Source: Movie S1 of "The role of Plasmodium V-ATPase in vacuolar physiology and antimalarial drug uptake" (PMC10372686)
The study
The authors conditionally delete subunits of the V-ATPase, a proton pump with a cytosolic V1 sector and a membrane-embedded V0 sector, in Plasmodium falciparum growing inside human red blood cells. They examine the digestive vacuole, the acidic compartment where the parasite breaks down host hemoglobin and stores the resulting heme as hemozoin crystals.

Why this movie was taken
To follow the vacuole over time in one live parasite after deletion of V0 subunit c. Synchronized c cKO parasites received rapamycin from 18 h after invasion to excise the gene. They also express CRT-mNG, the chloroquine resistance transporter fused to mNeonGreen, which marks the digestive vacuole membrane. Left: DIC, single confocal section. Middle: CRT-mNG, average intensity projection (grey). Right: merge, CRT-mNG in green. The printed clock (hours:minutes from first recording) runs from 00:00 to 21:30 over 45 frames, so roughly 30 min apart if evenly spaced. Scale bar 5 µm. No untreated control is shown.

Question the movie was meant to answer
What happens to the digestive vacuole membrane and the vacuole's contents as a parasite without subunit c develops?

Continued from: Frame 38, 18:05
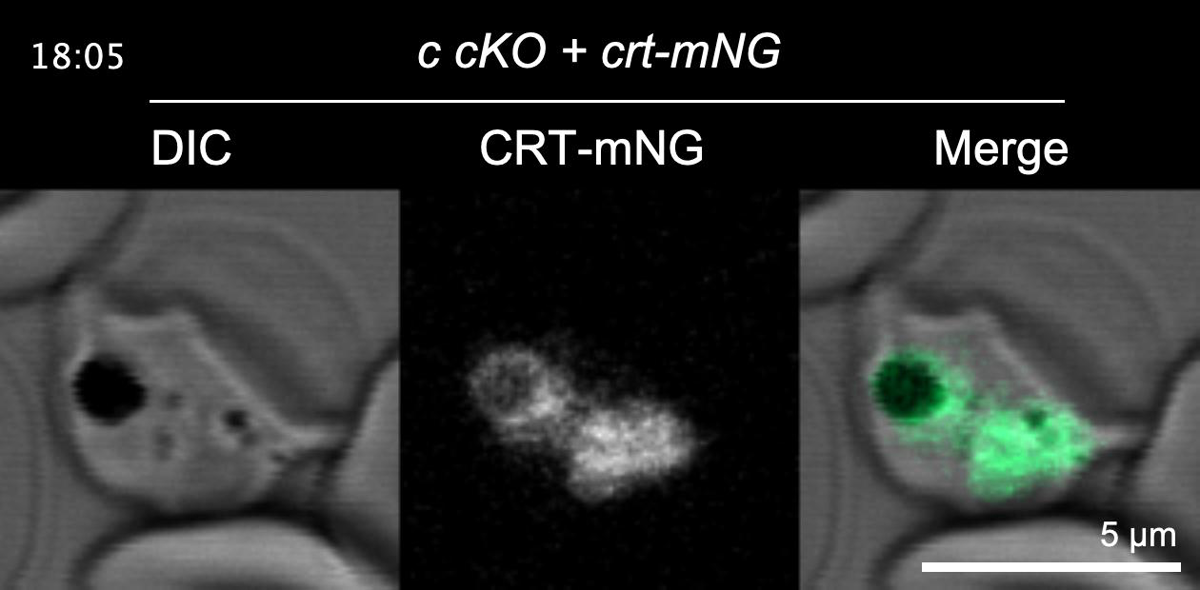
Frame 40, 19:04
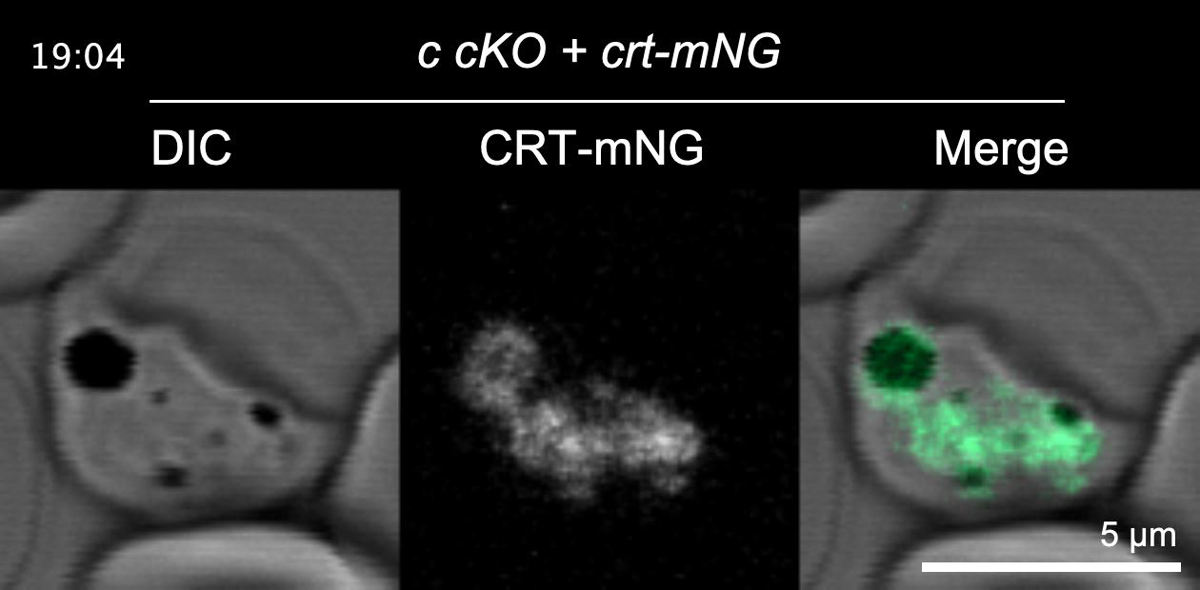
The vacuole's shed membrane is dispersing through the parasite, while the crystal-packed remnant stays compact. CRT-mNG has loosened from one dense mass into a patchy network almost 4 µm long, with two brighter clumps and faint signal reaching back to the remnant. This looks like many small vesicles or tubules spreading apart, although a continuous membrane network is not excluded. Peak brightness has fallen while the parasite's total CRT-mNG stays close to its level of several hours ago, so the dimming is mostly spreading, with little bleaching.

The remnant's CRT rim is dimmer and now fits closely around the hemozoin, at about 1.4 µm, so little free lumen probably remains. The hemozoin mass is rounder and slightly narrower, just over 1.2 µm against almost 1.4 µm at 16:37. Tighter packing could explain this, and so could loss of a few crystals; a large loss is unlikely.

The dark bodies in the cytoplasm have become more distinct. At 18:34 one lay within a small CRT-bearing lobe, and it still overlaps CRT-mNG, so some fragments probably carry cargo, either shed hemozoin or undigested hemoglobin.

The strand to the host cell's edge is gone and that end of the parasite has rounded, so the parasite has filled out there again.

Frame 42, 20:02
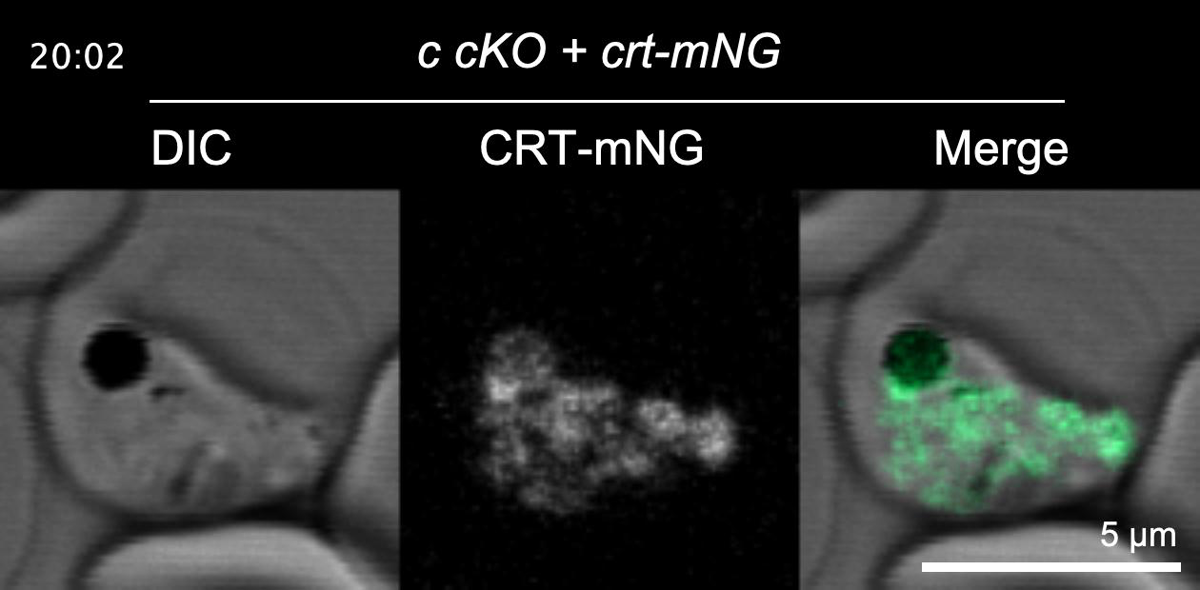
The vacuole's shed membrane has now scattered through most of the parasite's cytoplasm. By 19:33 CRT-mNG had split into a meshwork beside the remnant and a bright cluster at the parasite's tapered end, with a gap between them. This weakens the continuous-network idea, although thin links could be too dim to see. By 20:02 that cluster had resolved into two rounded bodies just under 1 µm across, one faintly ring-like, so some fragments probably enclose a lumen. The rest is many smaller patches.

The crystal-packed remnant keeps a dim CRT rim, and its hemozoin has not narrowed further, still just over 1.2 µm. Hemozoin also condenses in normal schizonts, so its packing may be partly developmental. Dispersal of CRT is the stranger change: in other work untreated control parasites keep CRT on a single vacuole, and inactivating subunit c splits it into many CRT-bearing compartments (PMC13645220).

The compact dark bodies, still clear at 19:33, have given way to smaller marks and streaks. They may have left the DIC plane, moved or broken up, so their contents remain uncertain.

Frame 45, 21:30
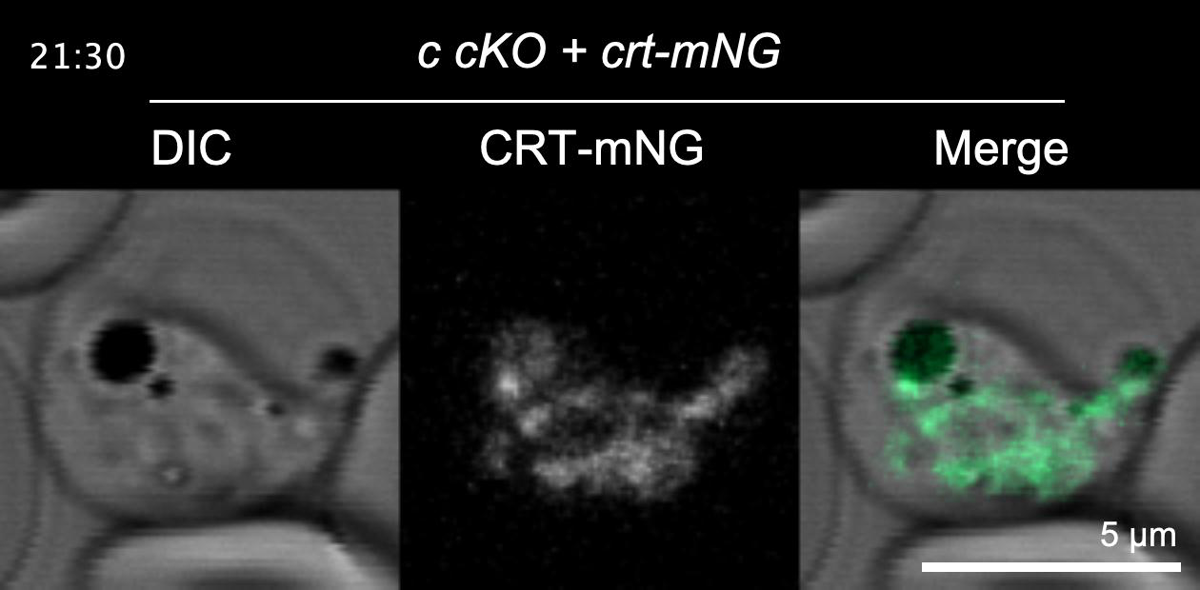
The vacuole's fragments keep redistributing, and one now seems to carry dark cargo in a narrow arm of the parasite reaching into the host cytosol. A dark body lay inside the tapered end at 20:32. By 21:01 one stood over 2 µm beyond that end, joined to it by a thin CRT-mNG trail; now it sits closer, at the tip of a shorter, thicker arm. It is probably the same body pushed out and partly retracted. In other work, stalled hemoglobin vesicles lack CRT and hold host cytosol at about red-cell concentration (PMC13645220), so one should show little contrast here. The dark, CRT-bearing body is better explained as shed hemozoin, though DIC cannot prove it. Dark bodies reappearing so soon suggests those missing at 20:02 had left the DIC plane.

In the cytoplasm, CRT-mNG went from a ring-like mesh to changing bands and patches, so the fragments remain mobile. The remnant keeps most of its hemozoin under a dim CRT rim, about 1.3 µm wide, with only about a seventh of the parasite's CRT-mNG.

Over the movie, vacuole membrane and crystals have largely separated, with no visible merozoites. This matches the vacuole fission reported after subunit c loss (PMC13645220), but without a control in this movie the cause is plausible, not proven.

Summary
The digestive vacuole of *P. falciparum* digests host hemoglobin and confines heme as hemozoin; from other work, V-ATPase proton pumping provides much of its acidity. Here, the vacuole stayed one sealed, mostly round CRT-mNG compartment for about 13 hours. It widened from 1.8 to almost 2.3 µm by 09:46, about double the volume, while its CRT-mNG rose and loose hemozoin rearranged inside; it then stopped growing. Its membrane formed brief spurs toward the parasite cytoplasm, frequent by 11:14-12:42, probably vesicle docking or tubule formation. The turning point came at 13:12-14:40, when CRT-mNG thickened on one side, the outline became angular and the main body shrank to 2.0 µm. By 16:37 the vacuole was a 1.8 µm sphere packed with hemozoin, with CRT-bearing lobes attached. Most CRT-mNG lay apart from it by 18:05 and had spread through the cytoplasm by 20:02. At 21:30 a dim-rimmed remnant, about 1.3 µm wide, still held most hemozoin but only about a seventh of the CRT-mNG, while small dark bodies lay elsewhere, one at the tip of an arm reaching into the host cytosol.

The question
In this parasite, the vacuole enlarges with its membrane intact for hours, then collapses around the hemozoin and its membrane redistributes as mobile fragments, some probably enclosing lumens. Most crystals remain packed in a shrunken remnant; a few probably travel with fragments. The movie answers partly. Frames 07:20, 15:09, 18:05 and 21:30 show the sequence clearly, but fragmentation, tubulation and stalled incoming vesicles cannot be fully separated, and CRT leaving the vacuole need not mean all its membrane left. Acidity and soluble contents were not measured. With one cell and no untreated control, the movie alone cannot separate loss of subunit c from late development or phototoxicity. Other work favours subunit c: control parasites keep a single CRT-bearing vacuole, loss of V0 but not V1 subunits splits it, and hemoglobin vesicles then accumulate (PMC13645220).

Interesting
1. The vacuole first doubled in volume, then shrank by over 40% between 12:42 and 16:37 with little or no visible crystal release. Fluid may leave through a sealed membrane, with surplus membrane shed as fragments. Confident in the size changes, low on mechanism. Test with a lumenal dextran and a pH sensor, alongside untreated parasites.

2. The remnant's CRT rim dimmed while the fragments held most CRT-mNG (17:06-21:30). The parasite's total CRT-mNG stayed nearly constant, so bleaching explains little. CRT may be sorted away from the crystal-bearing membrane, or the remnant may simply have less surface. Confident in the redistribution, low on sorting. Test with a second vacuole-membrane protein, a lipid dye and correlative electron tomography.

3. A dark body with a CRT-mNG trail moved out into the host cytosol and partly back (20:32-21:30); a fainter one stood beyond the border at 15:09. The parasite may be extending an arm containing vacuole-derived hemozoin, or its surface may be deforming as it declines. Fairly confident in the late arm, less in its contents. Test with markers for the parasite plasma and vacuolar membranes, polarized-light hemozoin detection, faster imaging and actin inhibitors.

